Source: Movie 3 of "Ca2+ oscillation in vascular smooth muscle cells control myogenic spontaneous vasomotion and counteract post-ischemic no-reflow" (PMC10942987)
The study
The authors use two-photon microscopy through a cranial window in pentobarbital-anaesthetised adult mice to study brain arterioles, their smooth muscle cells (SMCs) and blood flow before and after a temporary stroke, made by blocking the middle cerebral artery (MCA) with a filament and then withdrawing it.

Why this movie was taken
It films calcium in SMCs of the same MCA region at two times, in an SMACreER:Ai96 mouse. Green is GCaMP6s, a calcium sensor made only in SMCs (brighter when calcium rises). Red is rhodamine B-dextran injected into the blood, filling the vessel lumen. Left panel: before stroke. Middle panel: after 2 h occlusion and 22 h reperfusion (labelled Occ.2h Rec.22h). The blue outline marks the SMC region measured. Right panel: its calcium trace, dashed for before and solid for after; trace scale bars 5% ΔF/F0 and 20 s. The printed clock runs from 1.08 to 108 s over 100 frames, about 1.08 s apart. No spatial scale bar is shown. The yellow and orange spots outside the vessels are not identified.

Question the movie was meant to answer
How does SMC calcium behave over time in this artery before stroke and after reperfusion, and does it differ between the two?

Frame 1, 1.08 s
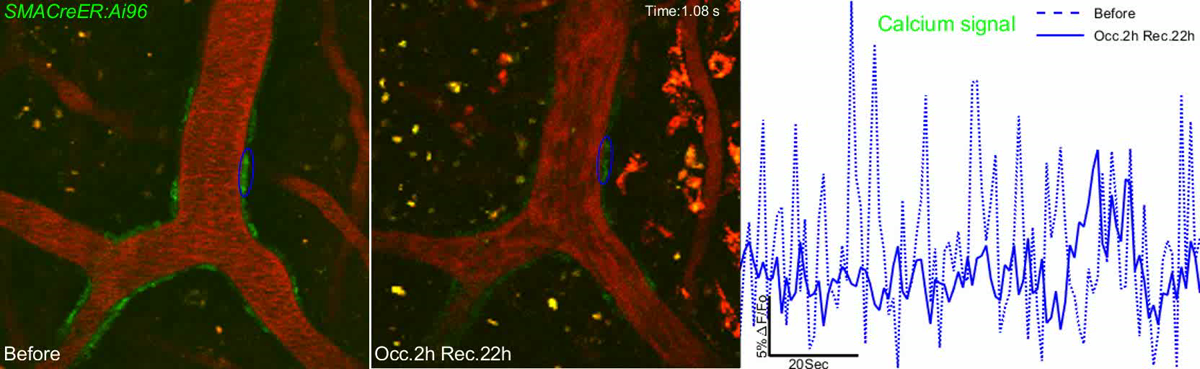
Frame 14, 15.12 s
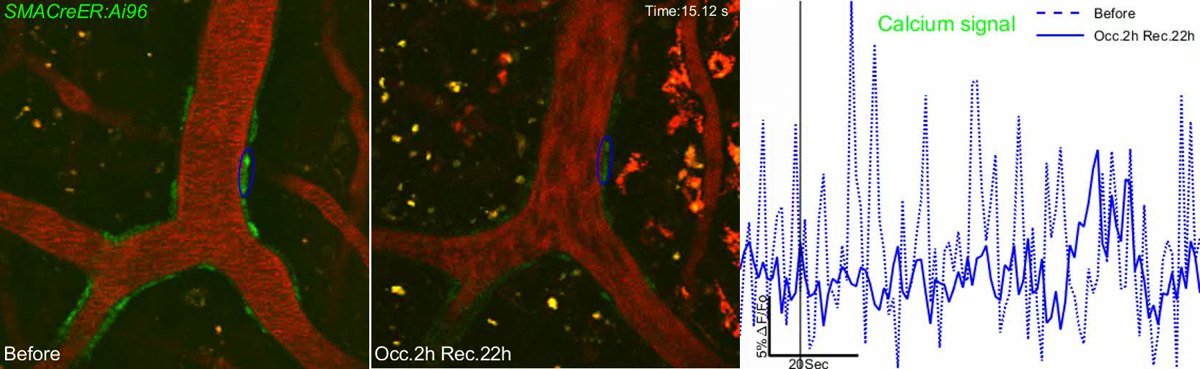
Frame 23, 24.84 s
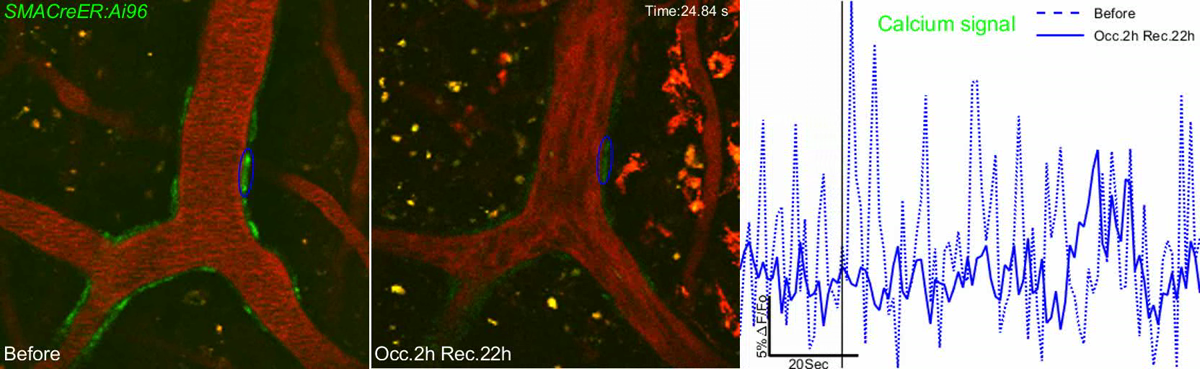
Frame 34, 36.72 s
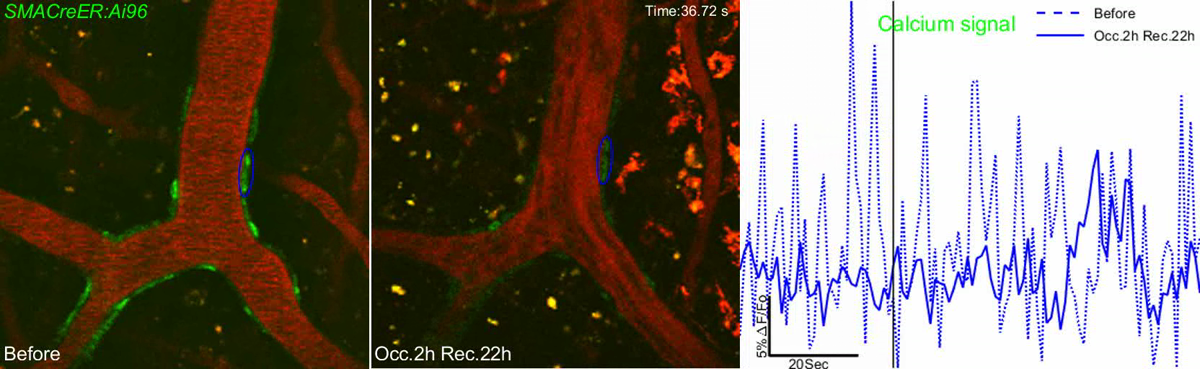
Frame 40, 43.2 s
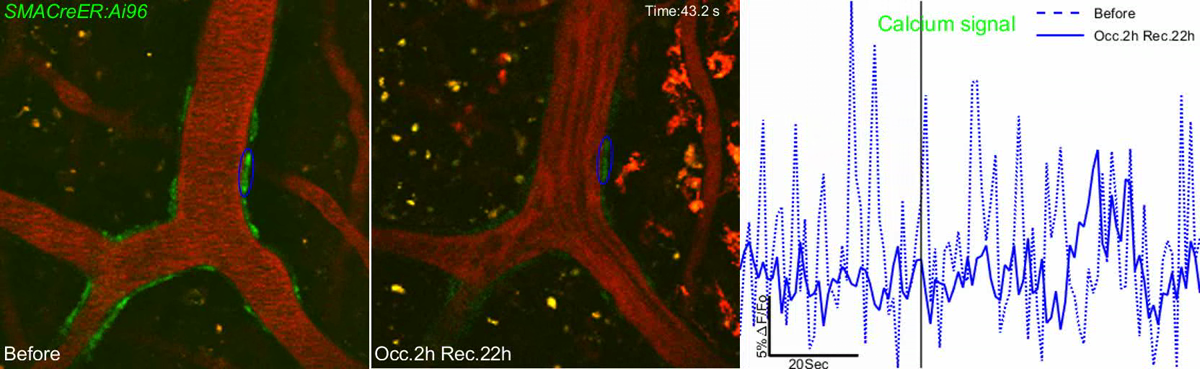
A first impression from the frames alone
The side branch is a wide dextran-filled vessel before stroke, but after reperfusion it shows mainly faint SMC signal with little visible lumen. Seen: before stroke this branch carries a broad dextran column flanked by bright SMCs. After reperfusion the same place holds a diffuse GCaMP6s patch with little dextran, while the trunk and both main branches remain filled. The same branch is the first to join the slow calcium rise. Inference: the branch may be constricted, collapsed or poorly perfused, and its sustained calcium could be part of a local no-reflow lesion. Alternatively, it may have tilted out of focus, so the plane grazes its wall.

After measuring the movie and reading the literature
Vanished artery branch is mostly out of focus
An artery side branch that seems to lose its blood after a stroke keeps about 83% of its wall-to-wall width, and its look is best explained by the second film being cut at a different depth, though a modest real narrowing cannot be ruled out.

The first reader saw a side branch of this artery turn from a wide blood-filled tube into a faint green smear 22 h after reperfusion, and suspected constriction or no-reflow. The decisive check, a z-stack, does not exist in the materials, and one of my tests partly opposes my own answer, so the conclusion is bounded.

The change is real but milder than described. Relative to the trunk, dextran is lower at 14 of 14 positions, yet a column still joins the stem and fades with distance. This is one branch in one mouse.

A vessel clamped down in focus should show two walls drawn together around a narrow bright lumen. Here the walls keep 82-87% of their spacing at 13 of 14 positions, and green now fills the space between them at 14 of 14. That is how a tube looks when the optical slice skims its wall. In a simple blurred-tube model of assumed size, an unnarrowed vessel cut off-centre fits best at 13 of 13 positions with a sharp focus, but only 8-9 of 13 with a blurrier one; a halved vessel never wins. The plane did move: three small vessels dim strongly between sessions, and others vanish or sharpen by eye. Movies 1, 2 and 6 show similar face-on walls where branches leave the plane, but none can test dextran loss after stroke.

Evidence against a pure focus account: near the mouth the dextran column is only 56-74% as wide, and with a blurrier focus some positions fit 15-30% narrowing better. The left main branch is narrower at 5 of 5 positions, by about a third, with edges that stay sharp, where the model predicts softer ones. A modest true narrowing therefore remains possible.

The calcium link is weak. The branch half-rises at frame 70, before crotch, stem and patch, but another rule puts crotch and patch earlier, and two other walls cross half at frames 52-53. The branch does not visibly narrow or lose red during the rise.

The paper prints this field in Fig. 3b without discussing the branch in the passages read and reports mixed diameter changes averaging to none. The nearest opened study found pial and penetrating arteries dilated at 24 h.

Inference: focus or tilt contributes (about 85%) and is probably the whole cause (about 60%). No-reflow in this branch is not supported; flow is untested. Green in such off-plane walls should not be compared between these sessions without depth matching.

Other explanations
1. Focus shift plus modest true narrowing (about 15-30%): about 25%. For: mouth positions and the left branch's sharp-edged narrowing. Against: wall separation largely kept; unnarrowed model wins most positions.
2. Strong constriction in focus: about 3%. Predicts a bright narrow lumen and dark centre; observed centre/wall green 0.35-0.75 and dim lumen. A 50% narrowed tube wins 0 of 13 positions at every blur. During the late calcium rise the branch neither visibly narrows nor loses red.
3. Collapse or no-reflow without plasma filling: about 3%. Dextran is present and continuous with the stem. Red fluctuates frame to frame above background (2.2-6.6 against 0.48), but noise and compression could do that: flow is untested.
4. Different dye or gain: real (trunk peak 143 to 89) but divided out by the trunk; cannot create face-on green.
5. Drift during the film: at most 0.2 px sideways; axial drift not directly measurable.
6. The wide plane change itself (tissue swelling, window or head re-mounting): cause untested.

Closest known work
PMC13061558 (opened, passages; nearest): repeated two-photon imaging of mouse tMCAO; pial and penetrating arteries DILATED at 24 h after reperfusion, precapillary arterioles and capillaries back to baseline. Same stage and vessels; opposite direction to the constriction reading; no SMC calcium seen in the passages read. What would be new is branch-selective narrowing with SMC calcium, which is not shown here.
PMC10942987 (source, opened): same field; mixed diameter changes, no mean change; branch not mentioned.
PMC12104562 (opened, passages): capillary blocks near constricted pericytes after recanalization, dextran fading over several microns; capillaries, not pial branches.
Abstracts only: PMC7196296, PMC9057602 (precapillary SMC/pericyte constriction); PMC8395146 (pial microvasospasm after subarachnoid haemorrhage); PMC7318612 (z-motion artefacts in two-photon imaging).

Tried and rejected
Raw red comparison (rejected: trunk peak itself is 38% dimmer). First profiles, a check, contaminated by bright spots; repeated with a narrower window in a check. First fit, a check, used only distances 24-36 px, favouring the focus account; replaced by all 13 usable positions in a check, which weakened it at the mouth. Left-branch red relative to trunk is 0.99 by maximum but about 0.8 by core median, so it does not settle the matter. Flow from brightness fluctuation: inconclusive. Red-green correlation as a z-motion test: raw 0.54, detrended 0.10, inconclusive. Incidental-vessel count: 3 of 7 sites clean and dimmer, the rest spoiled, unmeasurable or brighter. Checks ended in script errors after partial output.

